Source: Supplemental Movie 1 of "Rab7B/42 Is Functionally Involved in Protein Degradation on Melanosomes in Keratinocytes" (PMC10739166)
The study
The authors ask what happens to melanosomes (pigment organelles made by melanocytes) after skin keratinocytes take them up, and examine Rab small GTPases, which mark and regulate membrane compartments, using cultured mouse XB2 keratinocytes fed with melanosomes isolated from mouse melan-a melanocytes.

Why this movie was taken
To follow one Rab, Rab7B/42, in live cells given melanosomes. The XB2 cells stably express EGFP-Rab7B/42 (green). The purified melanosomes were pre-labelled with mCherry-M-INK, a probe that binds melanosomes (magenta). Cells were incubated with them for 2 hours before imaging. Single panel, xy view, confocal, 100x oil objective, 37°C and 5% CO2. The matching figure uses z-projected stacks; that the movie is also a projection is likely but not stated. One image every 10 min; the printed clock runs from 0 to 330 min. No scale bar in the frames.

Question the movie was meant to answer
Where is EGFP-Rab7B/42 relative to the labelled melanosomes, and does this change over time?

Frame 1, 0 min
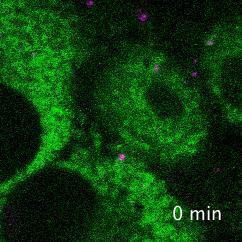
These are XB2 keratinocytes handling pigment organelles they did not make. In skin, keratinocytes take up melanosomes from melanocytes, typically enclose them in a host membrane, and keep or break down the pigment. Rab GTPases could give that compartment its identity: in general, a GTP-bound Rab sits on a membrane by its lipid tail and recruits effectors, while the GDP-bound form is held in the cytosol by GDI. Rab7B/42 has been linked in other cells to late endosomes, lysosomes and traffic back to the Golgi. The experiment asks whether it is recruited to melanosome compartments, and when.

Two hours after feeding, EGFP-Rab7B/42 is mostly spread through the cytoplasm, with uneven, mottled brightness that suggests a large cytosolic pool plus some membrane-bound protein too fine to resolve. It is excluded from large smooth areas, probably nuclei, and its level differs between cells. The few M-INK-labelled melanosomes are scattered. Some overlie or border Rab-positive cytoplasm, and a few of these look pale where both signals coincide; others lie in dim regions, so they may be outside cells or in weakly expressing ones. No melanosome has a clear Rab7B/42 ring. Overlap within diffuse signal does not prove recruitment, and uptake of each particle remains unproven here.

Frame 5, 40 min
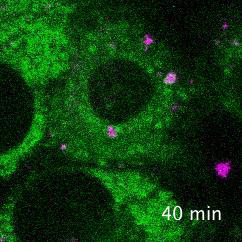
The central keratinocyte now has melanosomes deep in its cytoplasm, and Rab7B/42 is already collecting around two of them. One labelled melanosome or small cluster appears beside the nucleus by 10 min and can plausibly be followed to the cell's outer side. A second first appears against the nuclear edge at 30 min. The companion three-dimensional view explains its sudden arrival: at 20 min M-INK at this site lies along the upper face of the Rab-positive cytoplasm, and by 30 min it is embedded within it. Uptake from above is therefore very likely, though 10 min gaps hide the engulfment itself.

By 40 min the outer melanosome carries about twice the Rab7B/42 of its dim surroundings, brightest in a small rim, and the juxtanuclear one has a fainter rim at roughly 1.3 times its surroundings. A similarly bright melanosome in a Rab-poor region gains almost no Rab signal, which argues against bleed-through. The rims could be host membrane or endosomes docked against it.

Small Rab7B/42 puncta become clearer around this nucleus, probably endosomal or lysosomal membranes. The nuclear profile has roughly doubled in width, so flattening or a focus shift contributes.

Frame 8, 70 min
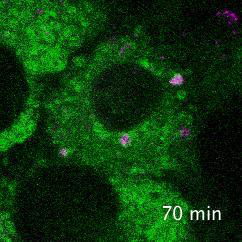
The central keratinocyte keeps Rab7B/42 around its melanosomes for half an hour, which looks more like a stable compartment than a passing contact. The juxtanuclear melanosome holds its place against the nucleus, and by 60 min a closed, thin Rab7B/42 ring encircles its M-INK-positive centre, about 1.5 times as bright as the nearby cytoplasm; it is still there at 70 min. This is what Rab7B/42 on an enclosing membrane would look like, although closely packed endosomes could give the same picture. The outer melanosome stays at about twice its surroundings, but there Rab7B/42 fills the overlap rather than forming an open ring, and a nearby M-INK-positive neighbour makes its identity at 50 min uncertain.

Association is uneven. A melanosome at the cell's outer margin from 50 min overlaps Rab-positive cytoplasm by 70 min with no local enrichment. It may be in a younger compartment, or still on the cell surface.

A small Rab7B/42 ring without M-INK has appeared beside the outer melanosome, probably an enlarged endosome or lysosome, so Rab7B/42 also marks compartments without detectable melanosomes. Fusion between the two is not seen.

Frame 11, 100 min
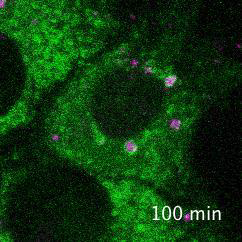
The central keratinocyte now shows more melanosomes close to its nucleus, and Rab7B/42 marks them to very different degrees. The outer melanosome, now against the nuclear edge, is the most enriched: its Rab7B/42 rises from about twice to three times its surroundings between 70 and 80 min and stays there. Around the juxtanuclear melanosome the ring is closed and sharp at 80 min, then brightens unevenly, with one crescent standing out at 100 min. Rab7B/42 is thus still being added to compartments that already carried it, either from the cytosol or on endosomes that dock or fuse.

The Rab-poor melanosome at the margin shifts inward by 80 min and shows at most a faint edge at 90 min, back to background by 100 min. In the companion three-dimensional view, a bright M-INK column at about this site rises above the Rab-positive cytoplasm, so it may be on the cell surface rather than in a slowly maturing compartment.

Other melanosomes appear along the nuclear edge from 80 min, one pale and one mostly M-INK-positive at 100 min. A small melanosome on the opposite side fluctuates between pale and M-INK-only, so its association may be transient or focus-dependent.

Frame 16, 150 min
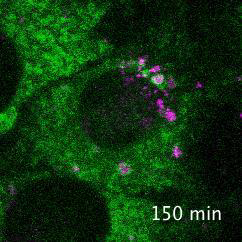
The central keratinocyte has a large load of melanosomes coming into view beside its nucleus, and Rab7B/42 marks few of them. From 130 min, many small M-INK-positive particles appear along the outer nuclear edge, some overlying the nucleus. They are unlikely to be all new arrivals: the companion three-dimensional view shows a dense M-INK mass above this cell's Rab-positive cytoplasm from 30 to 40 min, absent from the present plane, which extends toward this side by 130 to 150 min. These particles probably belong to its edge. Whether the mass sits on the cell surface or in Rab-poor cytoplasm above the nucleus is not resolved. Another Rab-poor cluster reaches the outer margin and overlies its cytoplasm by 150 min.

The early Rab-positive compartments persist. The outer melanosome keeps a rim nearly three times as bright as its surroundings around an M-INK-positive centre. The formerly juxtanuclear one roughly doubles its distance from the nuclear edge between 110 and 130 min yet keeps its ring, so this Rab7B/42 signal is not juxtanuclear background.

The marginal melanosome followed earlier, if it is the bright one now at the nuclear edge, remains Rab-poor, so nuclear proximity alone does not bring recruitment.

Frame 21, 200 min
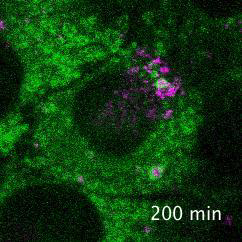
The central keratinocyte has a tighter group of melanosomes beside its nucleus, but crowding there does not equalise Rab7B/42. The cluster at the outer margin moves inward along the nuclear edge by 190 to 200 min, still mostly M-INK-positive. Dynein draws melanin inward in other keratinocytes (PMC10379423), but here the cell and the material above it are also shifting, so the motor is a guess. The bright Rab-poor melanosomes close in on the Rab-rimmed one by 170 min and abut it through 200 min without visibly acquiring its signal, which stays about three times its surroundings. The companion three-dimensional view places that Rab-positive compartment just beneath the overlying M-INK mass, so some apparent contact may be overlap in depth.

The formerly juxtanuclear melanosome lies away from the crowd, and its Rab7B/42 ring, modest at 160 to 180 min, brightens to almost twice its surroundings at 190 min. Rab7B/42 therefore probably follows the state of each compartment rather than its position.

Faint M-INK spreads over the nucleus, especially from 190 min. It comes from the mass above the nucleus, out of this focal plane, not from melanosomes inside it.

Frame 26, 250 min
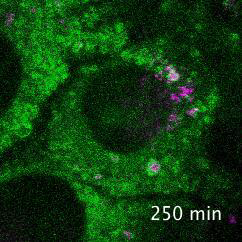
The central keratinocyte is keeping separate melanosome compartments in separate states, and Rab7B/42 stays on those that already carried it. The formerly juxtanuclear melanosome keeps its closed Rab7B/42 ring in every frame, at roughly 1.6 to 1.8 times the nearby cytoplasm, while its M-INK signal hardly changes. In the companion three-dimensional view it is embedded in Rab-positive cytoplasm with Rab7B/42 below and around it, which supports an enclosed compartment rather than a particle on the surface. At 240 min, small M-INK-free Rab7B/42 compartments lie close by; they could be endosomes supplying membrane, but no fusion is seen.

Beside the nucleus, the Rab-rimmed melanosome and its Rab-poor neighbours drift apart from 210 min without the neighbours gaining detectable Rab7B/42, so their apparent contact did not lead to fusion. One smaller melanosome gains a patch of Rab7B/42 at 250 min, about 1.4 times its surroundings, next to Rab-positive compartments; this could be early recruitment or a docked endosome.

The nucleus shifts toward the melanosome-rich side as a cleft opens along the brighter neighbouring cell, so some melanosome movement probably reflects cell movement rather than motor transport.

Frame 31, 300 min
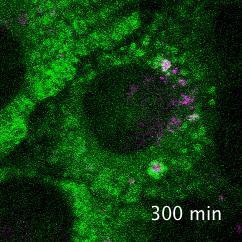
The central keratinocyte is building up Rab7B/42 on a melanosome that already carries it and possibly adding it to another. Around the formerly juxtanuclear melanosome, Rab7B/42 rises from about 1.7 times the nearby cytoplasm at 260 min to more than twice at 300 min, and the bright shell spreads outward. The shell is made of two or three bright lobes at 280 to 300 min, so endosomes packed or docked against the compartment are a good explanation; added membrane after fusion or continued recruitment also fit, and no fusion is resolved. The M-INK core keeps its size and brightness, so the shell thickens around an unchanged core. M-INK binds melanin itself (PMC7697890), so this shows no pigment loss but does not test protein breakdown.

The small melanosome with a patch of Rab7B/42 at 250 min keeps some at 260 and 270 min, then rises to more than twice its surroundings by 290 and 300 min. The signal is an irregular clump rather than a rim, so docking is as likely as recruitment. Its bright neighbour stays almost Rab-free.

Small M-INK-free Rab7B/42 puncta and rings are clear in the outer cytoplasm, probably endosomes or lysosomes, so the Rab is not confined to melanosome compartments.

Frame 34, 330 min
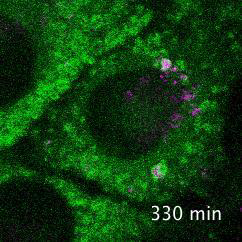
The central keratinocyte ends the recording with two durable Rab7B/42-positive melanosome compartments among many that stay Rab-poor. The one at the nuclear edge keeps its rim, about twice its surroundings. Around the isolated melanosome, the bright Rab7B/42 shell contracts frame by frame after 300 min, by more than a third by 330 min, so the build-up was not permanent. At 330 min it is also lopsided: a large Rab7B/42 lobe bulges on one side, and the M-INK, otherwise unchanged in amount, is notched where the lobe lies. The pigment may sit off-centre in an enlarged compartment, or a Rab7B/42-positive endosome or lysosome may be docked or fusing; one frame cannot decide.

The small melanosome with the late clump of Rab7B/42 loses most of it at 310 min and is back to background at 330 min, so that association looks transient or focus-dependent.

Clefts along both neighbouring cells change shape, so cell movement continues. Overall, Rab7B/42 association is selective and can last for hours, probably reflecting uptake and compartment maturation; pigment breakdown is not shown.

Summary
Keratinocytes take up melanosomes and usually hold them in host membrane, whose Rabs help set where the compartment goes and what it fuses with. At 0 min, EGFP-Rab7B/42 is mostly diffuse or finely mottled, with no clear melanosome ring. One melanosome then drops from the upper face of the central keratinocyte into its Rab-positive cytoplasm between 20 and 30 min, as the companion three-dimensional view shows. It has a faint Rab7B/42 rim by 40 min and a closed ring by 60 to 80 min, which it keeps to the end. A second melanosome reaches two to three times its surroundings from 40 to 80 min and stays rimmed. The ring changes in strength rather than in completeness: about 1.5 times the nearby cytoplasm at 60 min, more than twice at 300 to 310 min as a lobed shell, then smaller and lopsided by 330 min. Many other melanosomes seen from 130 min stay Rab-poor; most seem to belong to a mass lying above the Rab-positive cytoplasm. Rab7B/42 therefore appears to join selected compartments within tens of minutes and stay for hours. Fusion and pigment breakdown are not seen.

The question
The movie largely answers this. EGFP-Rab7B/42 lies around a subset of labelled melanosomes, and also on small compartments without detectable M-INK. The association changes over time: no ring at 0 min, a rim at 40 min, a closed ring by 60 to 80 min, a thick bright shell at 300 min, and a contracting, lopsided signal at 330 min. One small melanosome gains a clump of Rab7B/42 by 300 min, then loses it. The Rab-poor majority is not clean evidence for selective recruitment, because much of it may be outside the cell or above its Rab-positive cytoplasm. Tracking across 10 min gaps is uncertain, this view appears to be close to a single optical plane, only one cell is followed well, and enclosing membrane cannot be firmly separated from docked endosomes. Rab7B/42's function is not tested here; other work links it to protein degradation on melanosomes in keratinocytes, with little effect on melanin itself (PMC12429606).

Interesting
1. Neighbouring melanosomes differ in Rab7B/42, even when they abut from 170 to 200 min. The simplest explanation is that the Rab-rimmed one is inside the cell while many others lie above its Rab-positive cytoplasm; compartment age is the alternative. I am confident of the difference, moderately confident of the depth explanation. Labelling surface melanosomes with an impermeant probe, in pulse-chase feeding with Rab5 or LAMP1 imaged alongside, would separate them.

2. The isolated compartment gathers a thick, lobed Rab7B/42 shell by 300 min while its M-INK core keeps its size, then the shell shrinks by more than a third and becomes lopsided by 330 min. This could be endosomes or lysosomes docking and fusing, or an enlarged compartment with off-centre pigment. My confidence in either is low. Because M-INK binds melanin (PMC7697890), a steady core does not exclude breakdown of melanosome proteins. Faster three-dimensional imaging with preloaded lysosomal dextran and a melanosome membrane protein marker, plus correlative electron microscopy, could decide.

3. A melanosome mass lies over the nuclear region of the central cell, recalling the supranuclear pigment cap of epidermal keratinocytes. The companion view shows it above this cell from 30 to 40 min and shifting over it later, so its appearance beside the nucleus from 130 min is partly its edge entering the imaged plane. It may be an intracellular cap, which depends on dynein in other keratinocytes (PMC10379423), or a clump on the cell surface moving with the cell. My confidence is high for the position, low for the mechanism. A membrane marker, then nocodazole or dynein inhibition, would test it.

